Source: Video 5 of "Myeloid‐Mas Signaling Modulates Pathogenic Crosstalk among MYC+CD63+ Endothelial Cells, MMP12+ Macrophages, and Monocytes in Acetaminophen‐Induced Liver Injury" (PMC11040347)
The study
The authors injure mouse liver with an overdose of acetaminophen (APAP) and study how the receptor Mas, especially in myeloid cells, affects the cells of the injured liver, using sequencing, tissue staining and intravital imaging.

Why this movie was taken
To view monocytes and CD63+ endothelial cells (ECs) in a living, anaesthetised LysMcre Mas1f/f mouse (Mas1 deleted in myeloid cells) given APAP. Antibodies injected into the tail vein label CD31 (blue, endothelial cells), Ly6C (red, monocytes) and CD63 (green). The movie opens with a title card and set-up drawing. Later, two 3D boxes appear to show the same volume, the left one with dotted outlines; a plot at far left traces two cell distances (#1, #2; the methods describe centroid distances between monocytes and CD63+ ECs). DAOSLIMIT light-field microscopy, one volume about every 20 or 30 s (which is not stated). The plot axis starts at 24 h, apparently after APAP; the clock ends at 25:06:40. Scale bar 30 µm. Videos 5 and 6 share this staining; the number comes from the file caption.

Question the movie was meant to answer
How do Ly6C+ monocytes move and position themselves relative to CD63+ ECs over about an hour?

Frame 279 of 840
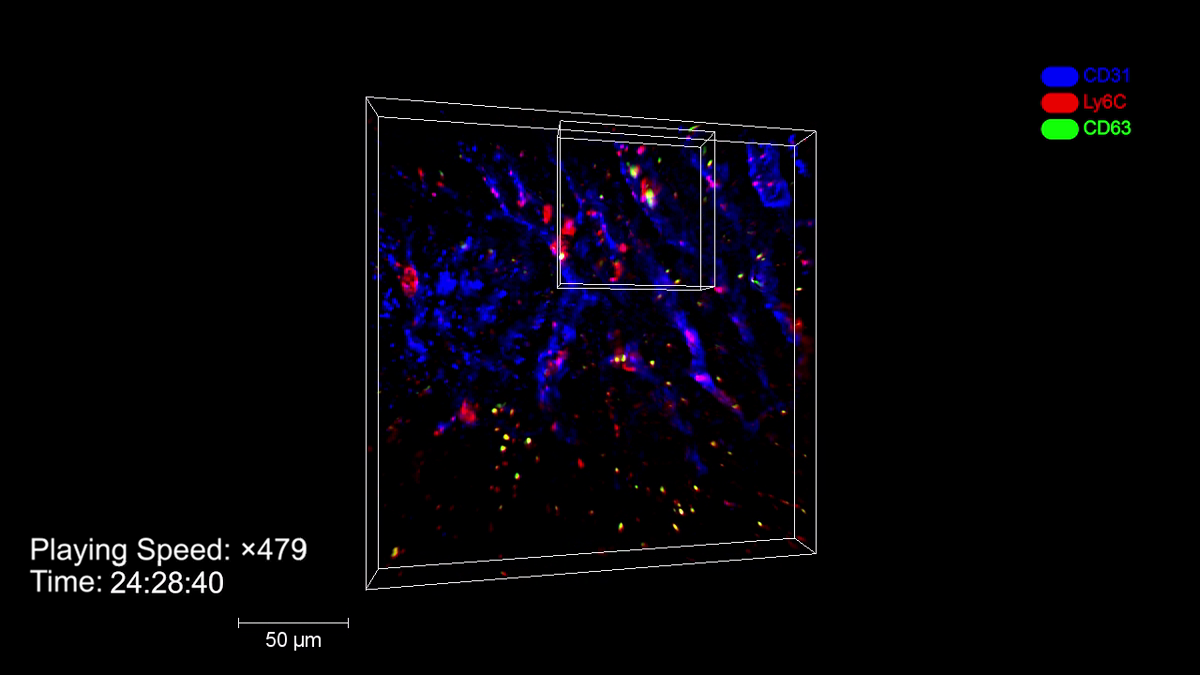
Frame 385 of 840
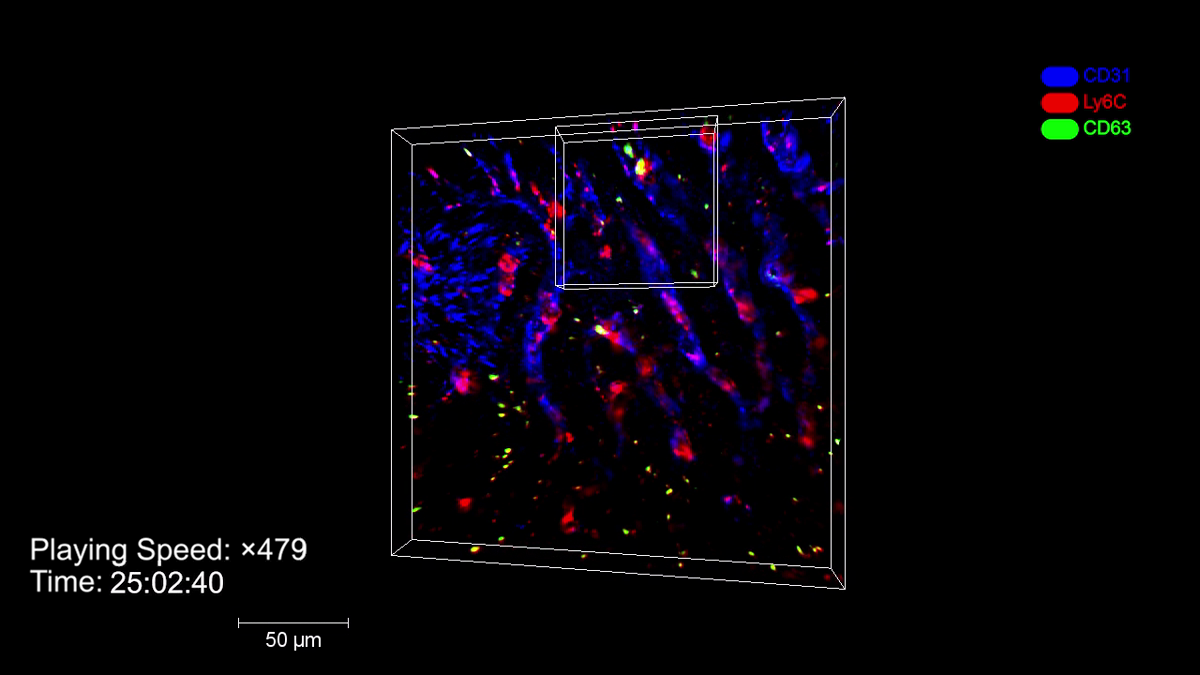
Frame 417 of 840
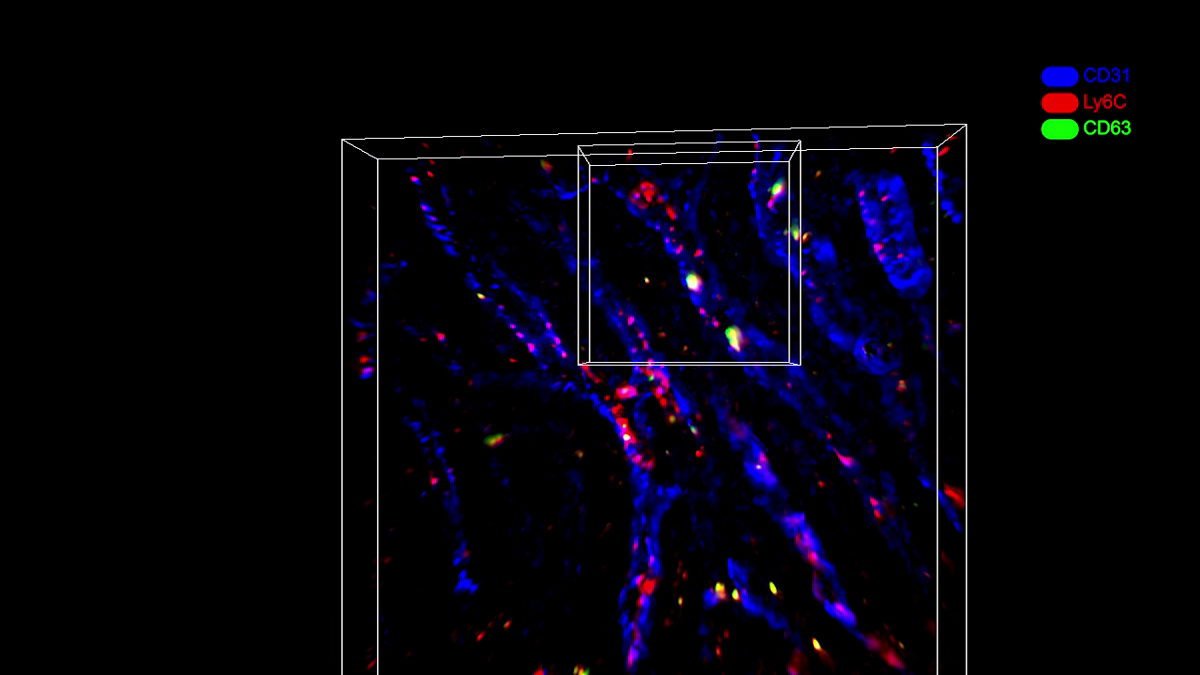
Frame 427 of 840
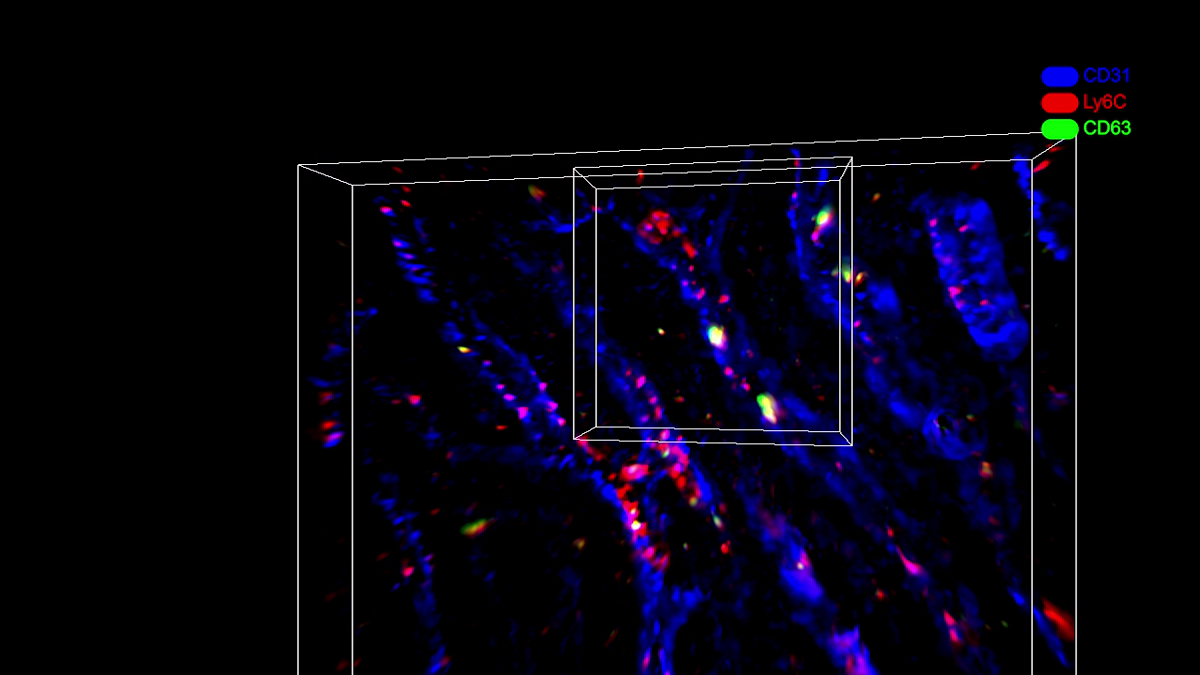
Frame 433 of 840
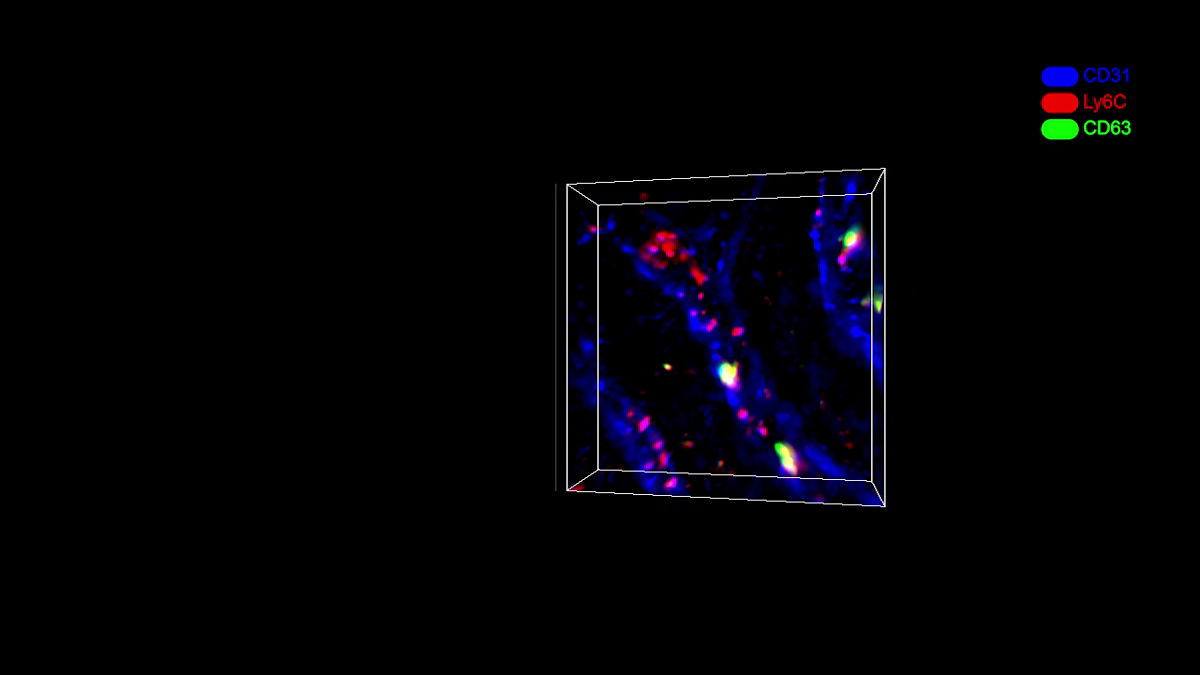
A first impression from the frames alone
Compact bodies carrying CD63 and CD31 could be activated platelet clumps or antibody-loaded phagocytes rather than endothelial cells. Seen: the CD63+ structures are compact ovals only a few micrometres wide, often overlapping CD31 and Ly6C. A bright spot with all three markers stays within or beside the Ly6C+ group in the neighbouring sinusoid for tens of minutes. When Ly6C moves away at 24:56, the tracked bodies look mainly CD63 with weaker CD31 than at the start. Knowledge: sinusoidal endothelial cells are thin and elongated. Activated platelets expose CD63 and carry CD31, bind monocytes through P-selectin, and accumulate in acetaminophen-injured liver. Inference: some contacts could be monocyte-platelet or monocyte-Kupffer cell contacts, which would change how the movie is read.

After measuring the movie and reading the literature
CD63 spots called vessel cells lack proof
In this injured mouse liver the two small bodies that the authors call vessel-lining cells are only about 4-8 by 2-4 micrometres and carry all three stains before the monocyte reaches them, and no label in the movie can tell whether they are lining cells, scavenger cells or platelet clumps.

The tests that would settle this, platelet, Kupffer and endothelial-reporter labels with single-stain controls, do not exist in the movie, so identity stays open.

The description itself largely holds. In 2 of 2 tracked bodies the CD63 signal is a small oval, mostly 6-8 x 2-4 and 4-6 x 3-4 um at half maximum, and both carry CD63, CD31 and Ly6C-channel signal before the monocyte arrives. A triple-bright spot remains at the neighbouring fork for about 20 min. Body CD31 falls late while the wall stays level, but #2 fell during the approach, #1 rose during contact, and CD63 objects across the field fell too. The fall is real in the display but not linked to the monocyte leaving. Saturation and projection limit all ratios.

Tissue drifts about 34 um. After removing it, 1 of 2 bodies stays with the wall and the other ends 9-14 um further along the vessel. Chained tracking gives 12-14 um, long steps 9 um to frame 815; injected shifts are recovered in 10 of 10 tests. Part of this coincides with a change of imaged section at frames 545-557, and depth is unknown, so it is an in-plane displacement, not proven migration.

Other movies cut both ways. In Video 7, 93-95% of CD63 pixels are also tdTomato-channel positive (4 of 4 frames), and the authors label such cells Kupffer cells (Fig 6B). But Video 5 gives 93-97% with a different red label, so crosstalk or autofluorescence may contribute. Video 7 also has small CD63+CD31+ bodies with weak tdTomato, and Video 6 has similar ones of about 2-3 um, fitting platelets or bright parts of endothelial cells.

The paper supports a CD63+ endothelial population by flow and staining (Fig S3D-E) and CD63 appears with APAP rather than in vehicle (Fig 1H). That makes endothelial cells plausible without identifying these bodies, since the intravital set has only three antibodies. Platelets on macrophages in this injury are already published (PMC7176690, PMC8233036), as is antibody clearance by Kupffer cells and LSECs (PMC8795706).

I judge endothelial 35%, phagocyte or antibody-loaded body 30%, platelet clump 20%, autofluorescence, crosstalk or aggregate 15%. The first reader's doubt is fair but neither alternative is shown. This is a labelling caveat for two bodies in one movie, with one modest motion measurement, not a new process.

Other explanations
(a) Phagocyte (Kupffer-type) or body loaded with injected antibody, about 30%. FOR: in 4 of 4 sampled Video 7 frames 93-95% of CD63 pixels were also red, against 4-5% area expected by chance, and 88-96% of 32-70 objects per frame; some were white, i.e. also CD31-channel positive; Fig 6B labels such cells Kupffer cells; all three labels precede contact; #1 may slide. Kupffer cells and LSECs clear circulating antibody (PMC8795706). AGAINST: the same red overlap is as high in Video 5 (93-97%), where red is Ly6C, so overlap alone may be channel crosstalk or autofluorescence; the Kupffer-like cells in Video 7 are mostly large and elongated; several Video 6 bodies have little red (17-23), so not every injected antibody is captured; little CD63 in vehicle liver.
(b) Activated platelet clumps, about 20%, untested. FOR: bodies of about 1.7-2.8 um in Video 6 and 2-6 um in Video 7; platelets gather on liver macrophages after APAP (PMC8233036, PMC7176690). AGAINST: no platelet label; strong Ly6C-channel signal before monocyte contact in 2 of 2 bodies; Video 5 bodies and one Video 6 body (about 6-7 x 4 um) are larger than a platelet.
(c) Autofluorescence, crosstalk or antibody aggregate, about 15%. FOR: all Video 5 CD63 objects are red; many red-green specks appear. AGAINST: red follows green only loosely (r 0.26, 0.49, limited by saturation), and colours differ between movies.

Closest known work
Nearest: PMC7176690 (opened): platelets (CD41+) sequester on resident and infiltrating macrophages in APAP-injured liver. Same: model, platelet-macrophage contact. Differs: fixed tissue, no CD63.
PMC8233036 (opened): intravital imaging about 3 h after APAP shows platelet recruitment; platelets adherent to Kupffer cells. Differs: early, CD41-labelled, no CD63.
PMC8795706 (opened): review, antibody clearance by Kupffer cells and LSECs.
PMC8564511 (not opened): Kupffer CLEC4F and platelet destruction.
Source PMC11040347 (opened in passages): calls the bodies CD63+ ECs.
Left as new: only the caveat for these bodies and one in-plane displacement measurement. Searches in checks showed no paper re-examining such CD63 bodies.

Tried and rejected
First body tracking lost both bodies; replaced by peak tracking, compared with segmentation positions. The full upward travel (34-46 um) is mostly tissue drift, rejected as motility. CD31 loss as a result of contact ending was rejected. Video 7 overlap as decisive proof of phagocytes was rejected, since Video 5 gives equal overlap with a different red label. Bleed-through of CD63 into red as sole cause is disfavoured, not excluded. Video 6 whole-field counts mix camera zoom and were not used.

